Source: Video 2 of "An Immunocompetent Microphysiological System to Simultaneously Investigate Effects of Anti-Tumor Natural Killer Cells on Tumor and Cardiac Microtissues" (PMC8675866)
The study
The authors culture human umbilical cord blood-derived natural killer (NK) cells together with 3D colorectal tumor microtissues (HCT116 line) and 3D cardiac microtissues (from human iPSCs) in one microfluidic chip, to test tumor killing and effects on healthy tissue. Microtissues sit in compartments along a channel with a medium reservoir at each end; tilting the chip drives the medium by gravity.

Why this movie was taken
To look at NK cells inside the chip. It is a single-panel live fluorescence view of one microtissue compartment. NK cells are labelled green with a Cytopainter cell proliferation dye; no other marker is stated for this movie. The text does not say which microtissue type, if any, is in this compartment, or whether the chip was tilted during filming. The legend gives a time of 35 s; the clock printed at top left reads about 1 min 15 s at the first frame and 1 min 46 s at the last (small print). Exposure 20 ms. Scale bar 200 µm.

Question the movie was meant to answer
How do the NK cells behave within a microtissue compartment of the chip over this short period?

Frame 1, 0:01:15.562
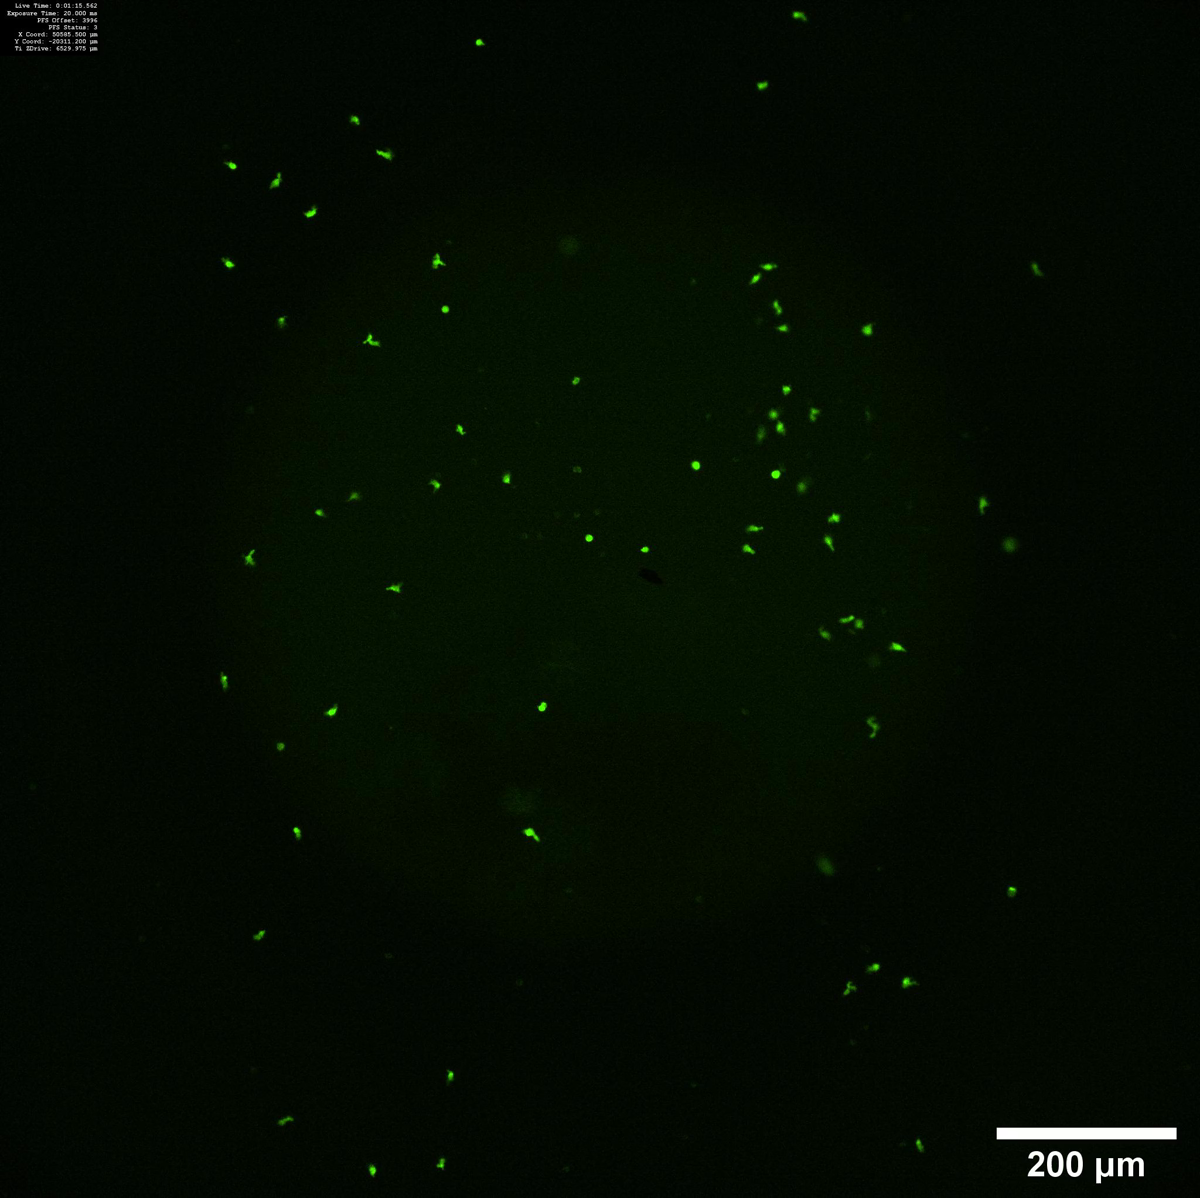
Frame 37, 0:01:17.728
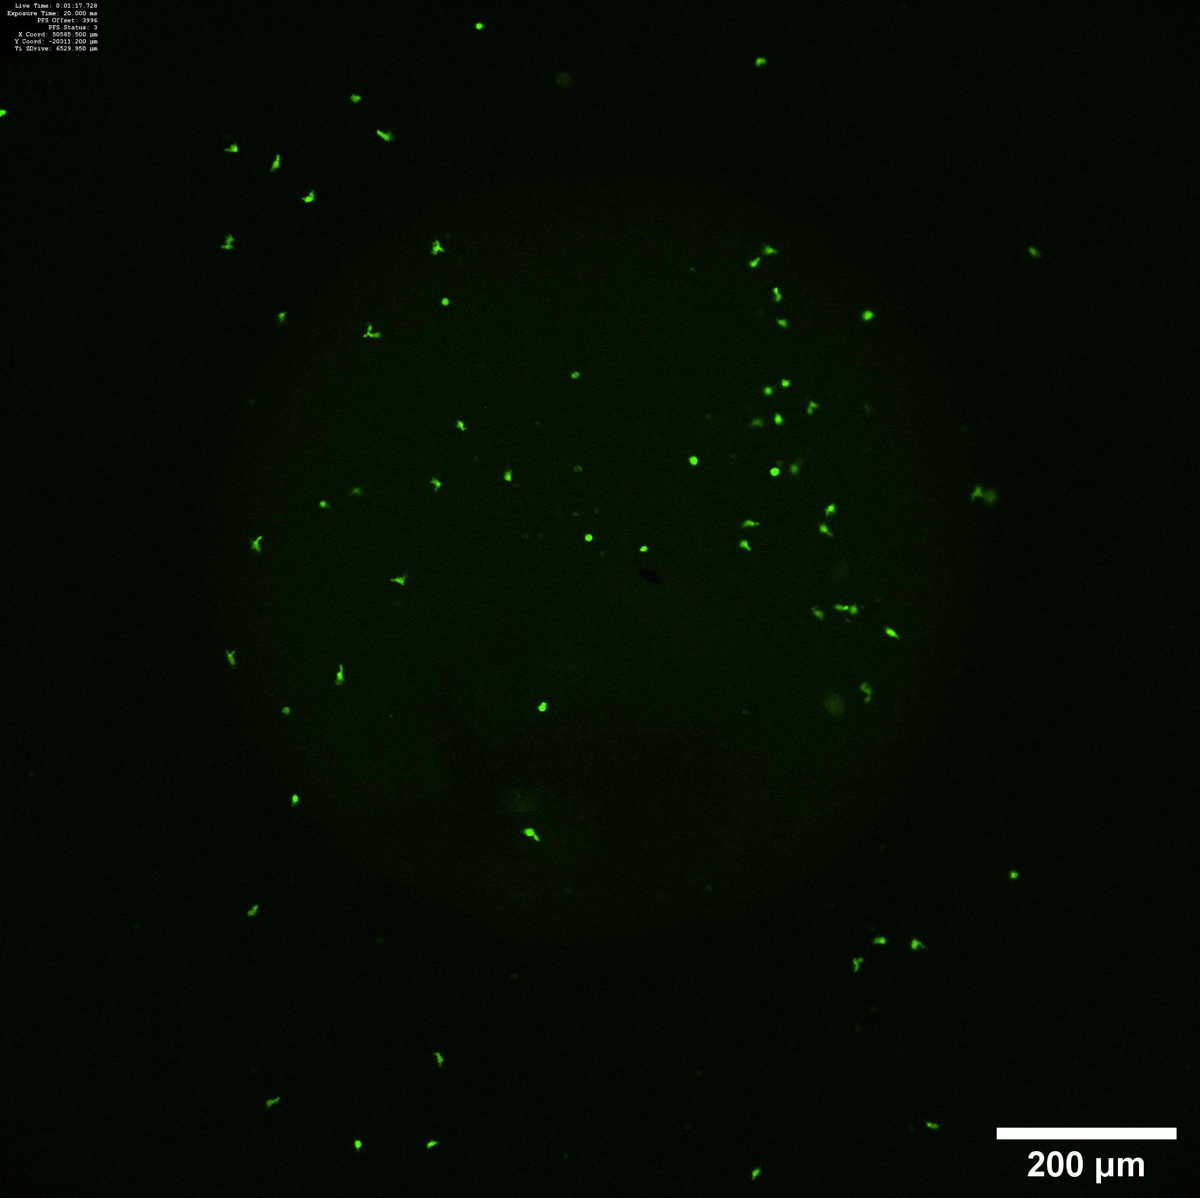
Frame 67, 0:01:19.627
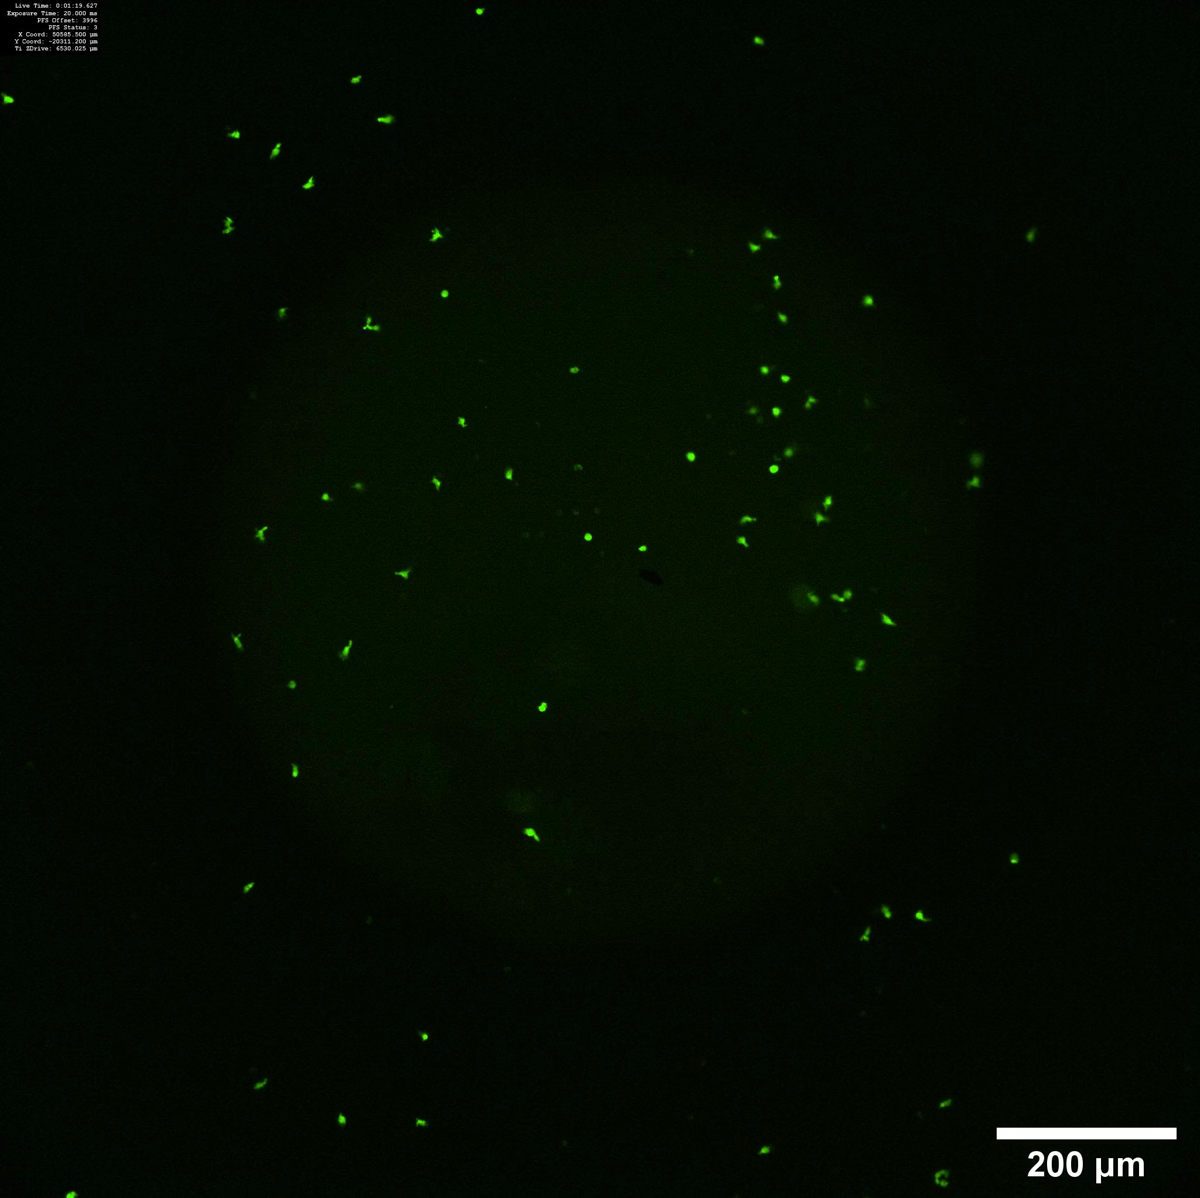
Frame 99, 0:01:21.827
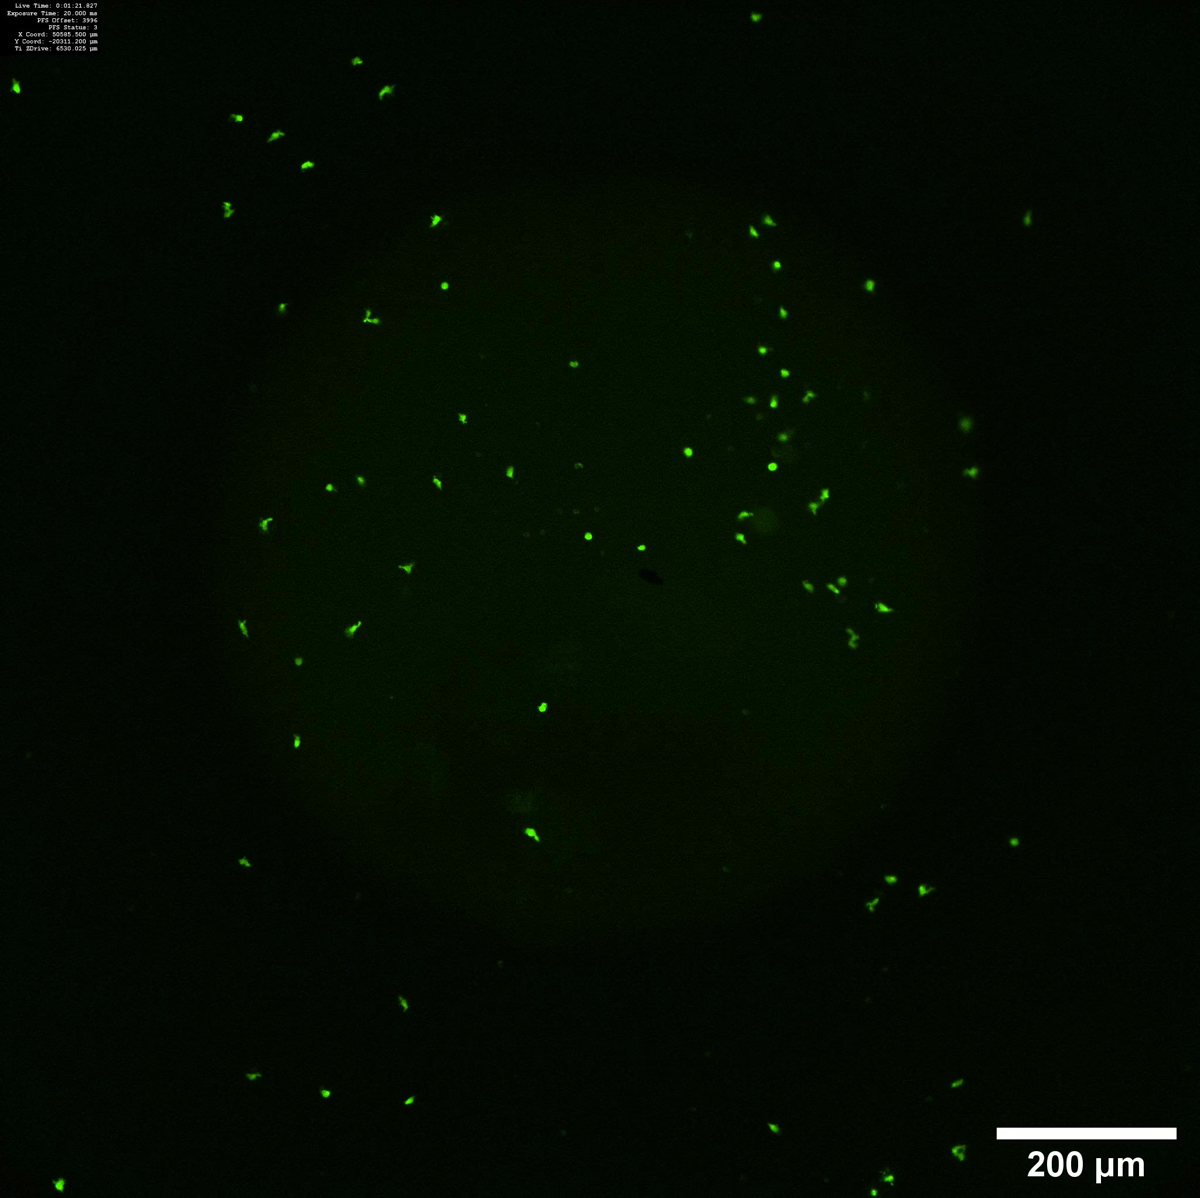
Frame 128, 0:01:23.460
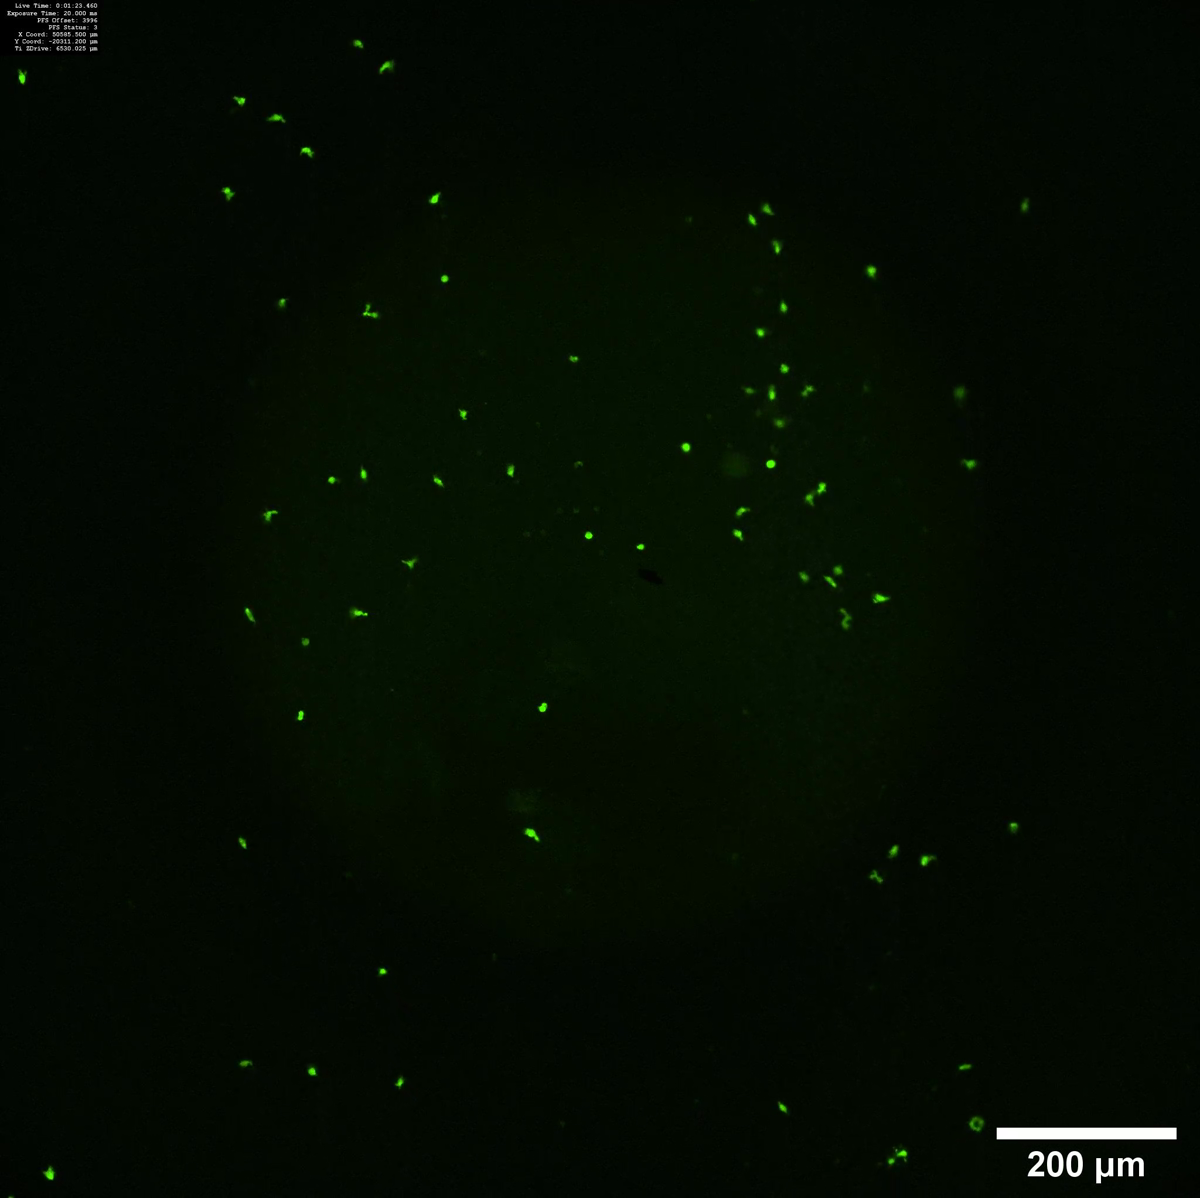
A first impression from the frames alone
A faint blurred patch beside the fixed upstream cell also stays put and may be a third held NK cell at another height. Seen: a diffuse, dim, labelled-looking haze lies roughly 35 µm from the elongated fixed cell and is in the same place throughout. The other blurred objects in the movie are carried off, often faster than the sharp cells. Inference: an NK cell that is out of focus yet stationary would need something holding it above or below the focal plane, such as the side or top of an unlabelled microtissue. It would be more direct evidence for a solid object than the parted flow, because the two sharp fixed cells could simply sit on the floor. The notes do not mention it. A reflection of the bright neighbour or a pool of released dye could look the same.

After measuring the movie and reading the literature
Blurred fixed patch may be a tissue-held cell
One dim blurred green patch stays put while labelled immune cells stream past, and it carries about as much green light as one out-of-focus cell, but its colour does not match one and no tissue was imaged, so a natural killer cell stuck to an unseen tissue ball is only the likeliest explanation, and one the paper's own pictures make ordinary.

While most natural killer (NK) cells stream through this compartment, one dim green patch stays where it is. That observation holds. What the patch is cannot be settled: the movie has no z-stack, brightfield or tissue stain, and one test that could be run, its colour, came out against a cell.

The patch is there in all 485 frames, about 34 by 26 µm, 37 µm from the elongated fixed cell, and shifts only about 3 px in 30 s. Sharp cells travel at a median of 9.5 µm/s.

Defocus spreads light without destroying it, so a blurred cell should carry one cell's light. The patch gives 8,660 units. A cell that really is blurred and drifting gives 8,961, sharp cells a median of 9,770 (n=68), and 300 random spots never exceed 4,488. But three of three other static patches fall in the cell range too (4,301 to 12,782), so the test is not specific. The red-to-green ratio is 0.19, against 0.44 for the drifting blurred cell and 0.33 for sharp cells. Compression or display scaling may contribute; stained debris or tissue glow would fit as well. A reflection is unlikely: 1,827 crops of moving cells show no ghost.

What could hold it? Averaging reveals a darker area about 325 µm wide at the upstream edge of the lit port, with the patch inside. None of 106 tracked sharp cells moves through it, while two to seventeen cross equal boxes around it, and the blurred cell passes outside. Figures 3B and S6B show this layout on Day 0: a dark tumour tissue at one edge of the port with sharp and diffuse green over it. That the dark area is tissue is inference. Stillness alone proves little, since five of six near-still sharp cells lie outside the area. The stage step of 3.7 µm was uninformative because compression changed with it.

An out-of-focus NK cell on or in a tissue remains the best single account, at about 50%. This applies to one patch in one movie; "third held cell" is not established, nor its height or mode of holding.

The reading would be ordinary anyway. The authors kept the chip without flow for three hours to let NK cells engage tissues and show NK cells on and in tissues at several depths. Only a live view of retention under flow would be left as new, and this patch is weak evidence for it. The other movie is an animation.

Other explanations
- Stained debris, dead cell or dye patch on tissue or wall (about 22%). Stationary and blurred alike; fits the colour mismatch; the one-cell light budget is then coincidence.
- Tissue autofluorescence or light scattered by an uneven surface (about 13%). Fits the other three patches and the colour mismatch; against: the haze has 2-4 times their contrast and is compact (6.0 against 1.5-2.6).
- Out-of-focus cell on the roof, floor or port wall, or in slow water, with no tissue (about 10%). For: 5 of 6 near-still sharp tracks are outside the dark area. Against: the patch lies well inside the port opening.
- Reflection of the bright neighbour (about 3%). 1,827 moving-cell crops show no offset ghost (18.0 against 18.0), while the same boxes find the haze (23.6 against 13.9). Fixed cell 2 has a patch at a different offset.
- Codec artefact (about 2%). Present in the least compressed frames and throughout. Codec does shape its texture and could have altered its colour.

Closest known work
- PMC8675866 (source, opened) is nearest: NK cells on and in tissues at several heights in this chip. Left over: these are stills; it shows no single cell held while flow passes.
- PMC4422268 (opened, abstract and passages): NK cells infiltrate cervical carcinoma spheroids in static plates; no flow.
- PMC7786051 (opened at passages): NK infiltration of colorectal spheroids with a flow-based density method; no live view of held cells found in those passages.
- PMC9358021 (opened at passages): circulating NK cells enter an alginate tumour model; a membrane separates it from the flow.
- PMC11973944 (search abstract only): immune cells recirculated by gravity flow beside a spheroid.

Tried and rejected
- Ghost test: negative, and the same boxes detect the haze.
- Colour match: failed, haze redder-poor than the blurred mover, 0.19 against 0.44. Display scaling and chroma compression could contribute; not tested.
- Light budget: passes, with a moving blurred cell as positive control, but so do 3 of 3 other patches. My earlier broad blurred-object list gave scattered values (about 300 to 30,000), contaminated by sharp neighbours and static structures.
- Correction: "no moving cell between x=360 and 856" holds for sharp tracks only. The blurred mover passes at x=829-839 there, still outside the dark area (x<735).
- The dark area's edges are partly codec blocks and it is narrower (325 µm) than a 400 µm tissue; it is cut by the port edge.
- Beating test on the two fixed cells: none seen, no positive control; tissue type unknown.
- Focus step and averaging: neither sharpened the patch.
- Common drift as proof of one support: not used, other specks drift too, and the dark speck drifts the other way.

